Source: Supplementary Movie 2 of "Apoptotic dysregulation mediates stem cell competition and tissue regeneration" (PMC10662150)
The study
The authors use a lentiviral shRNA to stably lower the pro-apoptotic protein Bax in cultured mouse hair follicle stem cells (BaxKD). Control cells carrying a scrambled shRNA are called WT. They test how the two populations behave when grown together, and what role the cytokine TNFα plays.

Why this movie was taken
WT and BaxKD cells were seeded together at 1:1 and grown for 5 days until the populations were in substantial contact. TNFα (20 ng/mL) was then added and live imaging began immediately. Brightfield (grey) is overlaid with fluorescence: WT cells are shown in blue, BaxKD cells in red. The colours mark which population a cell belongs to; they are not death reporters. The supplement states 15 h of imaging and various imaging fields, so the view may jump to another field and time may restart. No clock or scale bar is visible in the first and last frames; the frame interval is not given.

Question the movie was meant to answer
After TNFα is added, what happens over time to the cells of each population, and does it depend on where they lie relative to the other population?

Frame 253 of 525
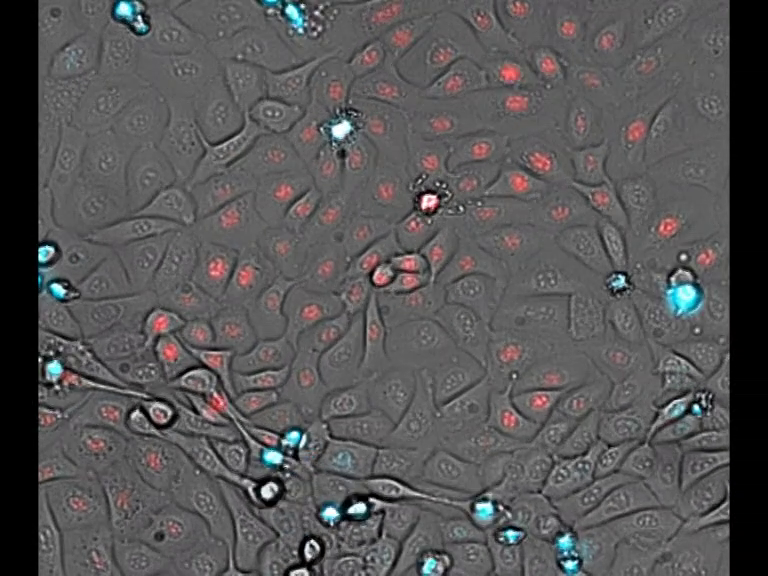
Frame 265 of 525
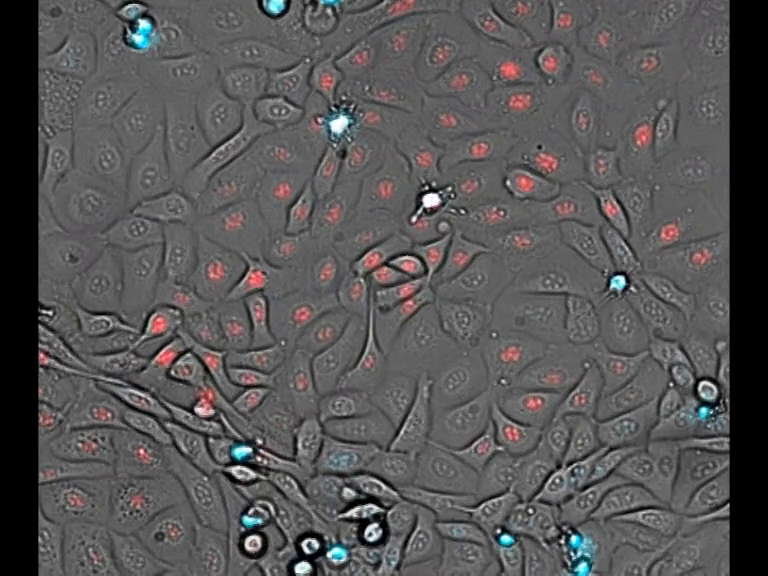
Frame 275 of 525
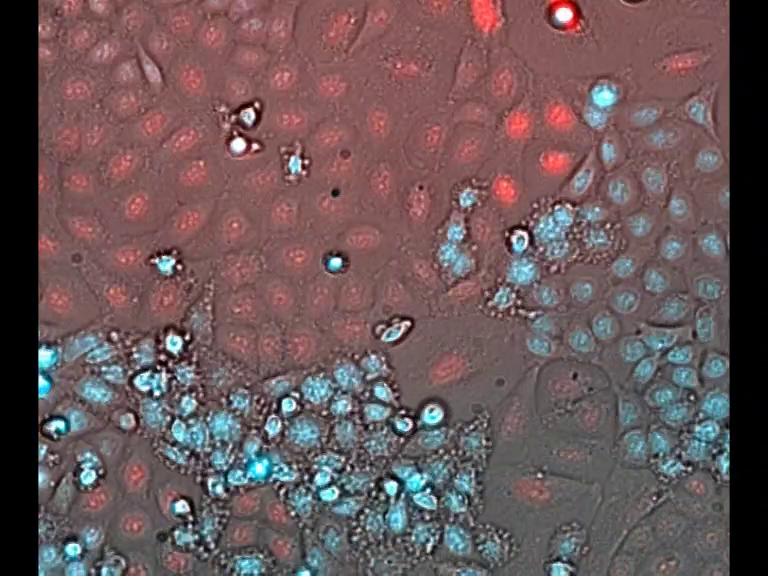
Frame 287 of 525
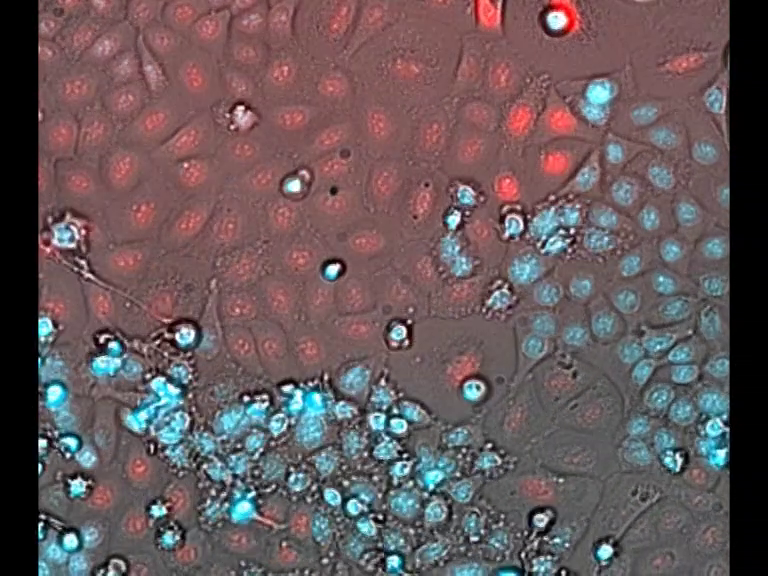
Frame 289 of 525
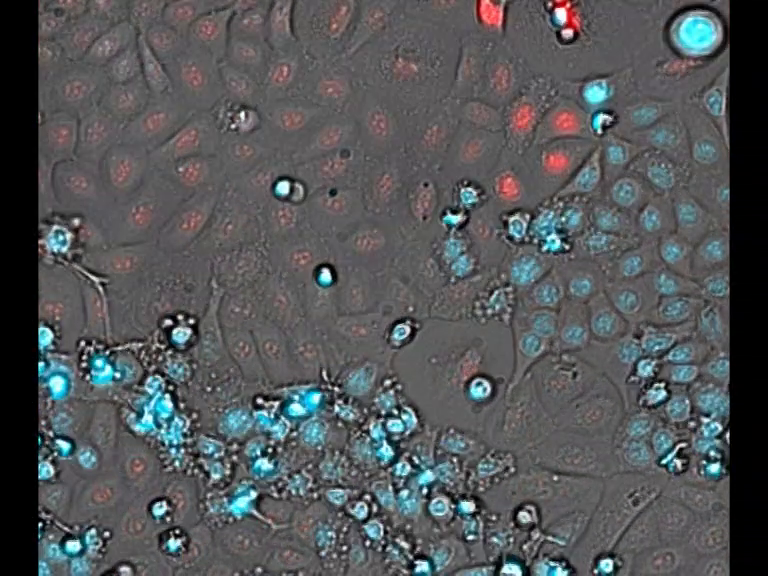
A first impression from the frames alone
A whole WT patch stays in a prolonged blebbing state that began too early to be clearly caused by TNFα. Seen: at 270, a few frames into this field, most of the patch is fringed with small blebs while many nuclei are still broad and oval. Many still hold this form at 285-289, and mass condensation is evident only by 300. Inference: blebbing is separated from final collapse for many frames, unlike the abrupt single-cell collapse elsewhere. If the field starts at TNFα addition, so many cells blebbing at once suggests priming by competition, handling or an edge before the cytokine, or an unreported imaging delay. Deaths here may therefore not all be TNFα responses.

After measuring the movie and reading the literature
Bubbling stem cells before and without added TNFα
In one filmed field, most cells of a normal stem-cell patch were already fringed with small surface bubbles in the first frame after TNFα, and similar bubbling appears in the untreated movie, where four of five followed normal cells lost most of it, so bubbling alone is neither clearly a TNFα effect nor proof of dying.

The limits come first. There are no frames before TNFα, no vehicle arm of this field and no death reporter, so no cause can be shown. The one per-cell timing test I could run came out against a benign reading: automatic tracks scored fringed cells as collapsing earlier than smooth ones (median frame 271 against 290.5, 13 and 10 cells). It lost 42 of 74 cells and probably jumped between crowded neighbours, so I trust neither it nor my earlier patch-level comparison, and I withdraw the claim that fringing did not hasten death.

What is seen is narrower. Field 4 begins at frame 266, and in that frame most cells in the lower-left WT patch already carry beaded fringes around oval nuclei: 57 of 67 segmented objects on a crude score, against 40% of 43 in the smoother patch at right. Some cells there are already condensed. One cell was followed in every frame: fringed from 266 to 286, collapsed at 287. By the interval inferred from Fig 3f, or from 15 h per field, that is about 2.6-3.4 h. Other fringed, uncondensed cells are still present at 284-296, but I did not measure the patch as a whole.

The untreated movie is the control. In one WT patch I followed five fringed cells by eye: four lost most of the fringe with oval nuclei by frame 685; three of these were uncollapsed at 712, one had rounded, and the fifth stayed fringed. Three fringed BaxKD cells in another field were all uncollapsed at the end, though only one lost its fringe; BaxKD cells resist apoptosis, so this says little about WT. The ring score over time does not show the fading; it rests on hand-followed cells.

So similar blebbing arises without added TNFα, and can fade in some untreated WT cells. This supports the reader's caution that time-zero blebbing need not be a TNFα response. It does not show priming by competition, handling or an edge, nor that later deaths were independent of TNFα. An unreported delay remains a live rival, though the legend says imaging was immediate and Fig 3g shows about 95% WT survival at 2 h.

The paper reports blebbing untreated WT losers and slow WT-WT deaths and treats blebbing as apoptosis; Figs 2, 3 and 5 and Supplementary Figs 2 and 3 show no time-zero fringed patch or fading. The nearest outside paper I opened, PMC10329692, shows recovery from blebbing after toxin washout. What is left as new is the cell type and setting. Pre-TNFα footage with caspase reporters would decide it.

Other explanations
1. Early TNFα death with an unreported delay or trimmed start: about 25%. For: strongest fringe of all fields, more condensed area at the start, earlier scored collapse, delay not stated, field 6 has 82 frames against 89. Against: legend says immediate; Fig 3g WT survival about 95% at 2 h; one cell kept an oval nucleus 20 frames; smooth WT patch in the same frame.
2. Competition-driven apoptosis already under way: about 15%. For: the paper reports blebbing WT cells beside BaxKD without TNFα and about 7 h to completion among WT. Against: 4 of 5 followed untreated WT cells lost most of the fringe, and BaxKD cells show it too.
3. Sharpening, focus or display artefact: about 5%. Beads are exaggerated, but fringed and smooth cells share frames and fringes come and go.
4. Rapid turnover of short blebbing episodes: against it, the one securely followed field 4 cell is fringed in all frames 266-286; patch-wide untested.

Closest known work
PMC10662150 (source, opened in part): same cultures; reports blebbing of untreated WT losers and treats it as apoptosis. Not described: time-zero fringed patch, fading of fringes, fringed BaxKD cells.
PMC10329692 (opened in part; nearest outside paper): neuronal cells recover from blebbing and nuclear condensation after ethanol washout. Same: blebbing is not a point of no return. Differs: toxin, washout, neurons, reporters.
Titles/abstracts only: PMC6170572 and PMC5655817 (anastasis reviews), PMC5562711 (non-apoptotic ROCK-1 blebbing in retina), PMC10778383 (only a subset of cells in one culture blebs).
My first version carried a partial paper id, 'PMC12915-type', that matched no search result; it is withdrawn.
Left as new: only the cell type and setting, hair follicle stem cells in untreated winner-loser co-culture.

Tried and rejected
Withdrawn: my earlier claim that fringing did not hasten death. It rested on patch-level condensed area (25% rise at 297 v 300, half-rise 320 v 317), which mixes fringed and smooth cells and subtracts an unequal starting level; the per-cell track points the other way but lost 42 of 74 cells. The question is left open.
Against fading: the ring score in untreated patch 625 does not fall clearly (1.30, 1.35, 1.38, 1.40, 1.29, 1.22; texture 12.8 to 14.3), and field 4 lower-left falls only 1.41 to 1.16. The score rises as display contrast rises and does not isolate single cells, so fading rests on the hand-followed cells alone.
Red background as a clock: rejected, starting level differs by field (8-143). A large lower-left nucleus in field 4 that stays oval to 296 was dropped as evidence of reversal: it is unclear whether the beads were its own. Frame differences in Movie 1 gave extra hits; only the regular field starts were used. Searches cover titles and abstracts.

